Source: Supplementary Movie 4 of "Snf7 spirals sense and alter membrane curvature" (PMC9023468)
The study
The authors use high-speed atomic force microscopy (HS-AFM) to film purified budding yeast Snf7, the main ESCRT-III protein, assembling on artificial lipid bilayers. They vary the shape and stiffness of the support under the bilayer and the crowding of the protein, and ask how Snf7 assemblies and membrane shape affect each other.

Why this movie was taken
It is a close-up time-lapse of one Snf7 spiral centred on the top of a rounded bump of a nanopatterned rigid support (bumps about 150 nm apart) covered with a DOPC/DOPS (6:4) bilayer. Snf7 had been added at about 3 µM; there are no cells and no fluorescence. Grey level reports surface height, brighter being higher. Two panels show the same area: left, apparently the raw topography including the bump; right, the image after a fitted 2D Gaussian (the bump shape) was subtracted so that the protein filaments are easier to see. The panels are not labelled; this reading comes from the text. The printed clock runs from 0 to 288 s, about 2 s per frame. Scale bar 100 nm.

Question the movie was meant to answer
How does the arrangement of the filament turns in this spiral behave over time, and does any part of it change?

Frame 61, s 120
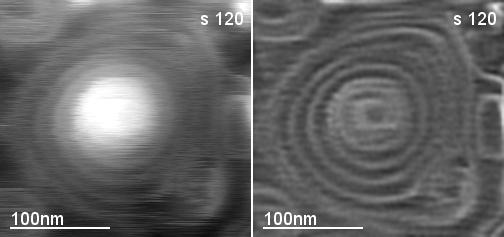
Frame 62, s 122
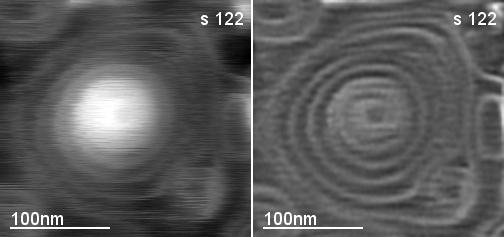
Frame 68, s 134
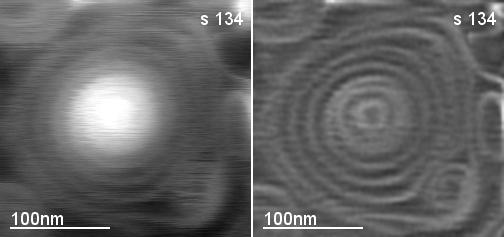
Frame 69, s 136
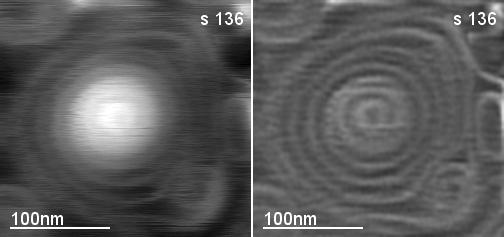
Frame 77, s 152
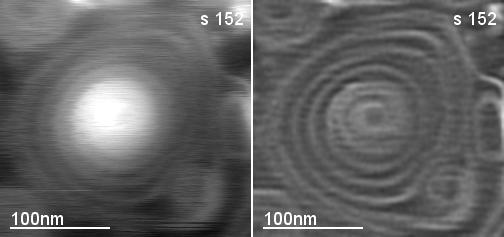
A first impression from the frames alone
The central curl tightens on average but keeps an open hollow. Seen: the inner ring goes from about 32 nm between crests, open on one side, to about 25 nm, with roughly half the hollow area and a second filament resolved between its wall and the third turn on one side. Scan-to-scan hook, box and ring outlines hide this trend. Established: Snf7 filaments have a preferred curvature, and strongly over-bent inner turns should cost energy. Inference: the inner end may rewind, slide inward, or gain polymer until bending or the curved summit stops it. Inward tightening is notable because simple release of over-bending would instead favour widening, if this ring is tighter than its preferred radius. Saturation and streaks limit confidence.

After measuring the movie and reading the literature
Spiral's centre tightens modestly, then partly reopens
In one protein spiral described as unchanging for five minutes, the innermost loop narrowed by about a fifth and then partly reopened while neighbouring outer turns held almost still; none of six other spirals measured showed the same lasting step, and the cause is untested.

What could not be tested comes first: this movie has no retrace image, no force change and no washout, and the filament's inner end cannot be followed. Cause is therefore open, and the evidence for lasting narrowing is 1 of 7 spirals measured.

The paper says this spiral does not reshape. Its probability map averages all frames, as the flowchart in Supplementary Fig. 6 confirms, so slow changes at the centre would be hidden. For the neighbouring outer turns stability holds: to frame 120 their span changes from 115 to 112 nm across and stays at 100 nm vertically.

The innermost ring does change. Its crest radius is 15.0 nm in frames 1-45 and 12.1 nm in frames 81-112, with errors of 0.3 nm; raw data give 14.9 and 12.2, and less-saturated raw frames 15.0 and 12.0. Simulated blur, scan lag and tip blunting leave the radius unchanged or larger, and frames matched for contrast keep the difference. The hollow loses about 30% of its area, not half, and blunting alone can mimic that, so area is weak evidence. It is not steady tightening: width drops, recovers, falls and partly returns, ending at 13.7 nm in the flattened panel.

The extra filament beside the ring is less secure. The flattened panel shows two right-hand crossings in four of four windows after frame 47, but raw data show both in only two of four. The flattened panel is also smoothed over several frames, so its scan-to-scan shapes are not independent.

My preferred reading, inferred, is that a free inner end repositions inside a coil whose outer turns are held by crowding. Rewinding, sliding and added monomer would look alike. A feedback change or a tip pushing a loose filament remains possible, because the change is mostly horizontal and contrast falls in several regions. No preferred radius is measured here, so the first reader's point that tightening opposes relaxation is untested.

Elsewhere, none of five apical spirals in Movie 6 shows a common shrinkage. The step would survive that movie's sampling, though three of the five are too unsteady to be strong negatives. On flat support in Movie 3 the inner hook wanders reversibly. The paper shows innermost-turn dynamics on soft PDMS, and Vipp1 spirals curl inward to a curvature limit. What is left as new is small: an in-plane, partly reversible narrowing of one innermost turn on a rigid bump.

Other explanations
1) Tip, feedback or tip-force effect. For: mostly horizontal change, falling contrast in several regions, and dilation alone reproduces the area loss. Against: blunting, lag and blur fail to reproduce the smaller crest radius; width does not follow right-flank contrast frame by frame (detrended rho -0.12, raw -0.37), and matched frames keep 15.0 vs 12.0. The simulations do not cover a change of scan feedback on the slope or the tip pushing a loose filament. About 0.2. 2) Scan scale or alignment: outer span changes under 3% against about 20%; under 0.05 as whole cause. 3) Flattening, saturation, smoothing: less-saturated raw frames agree; under 0.05 for the radius, but the second crossing is less secure in raw data. 4) Monomer added at the inner end: possible, 3 micromolar Snf7; the paper reports peripheral growth. About 0.15, within the real-rearrangement share. 5) One-way driven tightening to a curvature limit: partial reopening argues against; about 0.1, within that share.

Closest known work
Nearest opened: PMC9023468 (source). Same molecule and movie; it reports innermost-turn dynamics and reversible out-of-plane changes on PDMS but no reshaping here. Left as new: an in-plane, partly reversible narrowing of the innermost turn on a rigid bump, in one spiral. PMC11919738 (Vipp1, passages opened): spirals curl inward until a curvature limit and close into rings; same inward curling, different protein and one-way ring closure. PMC4720517 (Snf7 structure, passages opened): no inner-end dynamics in the passages read. PMC9612822 and PMC6806514 (simulation models; abstract openings only). Earlier Snf7 HS-AFM work known from memory (Chiaruttini 2015, Mierzwa 2017) was not in the open collection: an untested lead that could already contain such inner-turn motion.

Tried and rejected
Steady shrinkage: rejected as full description. Loss of half the hollow: rejected, about 30% at most. Area as proof: dropped, because simulated blunting reproduces it. Saturation, whole-field scaling, blur, lag and blunting as causes of the radius change: not supported. Core template score: not used, since the outer turns drift too. Automatic ring and area finders failed at 121-128 and 113-120. First Movie 3 measurement wrongly cropped and discarded; its repeat traces the open hook imperfectly. Power check: degrading this movie to Movie 6 sampling still recovers 15.0-15.5 -> 12.5 nm, so sampling alone would not hide the step; however, Movie 6 spirals A, D and E swing by several nm between windows, so only B and C are quiet enough to exclude it with some confidence, and C drops at its last window. Not run: trace/retrace, force, washout, inner-end tracking.

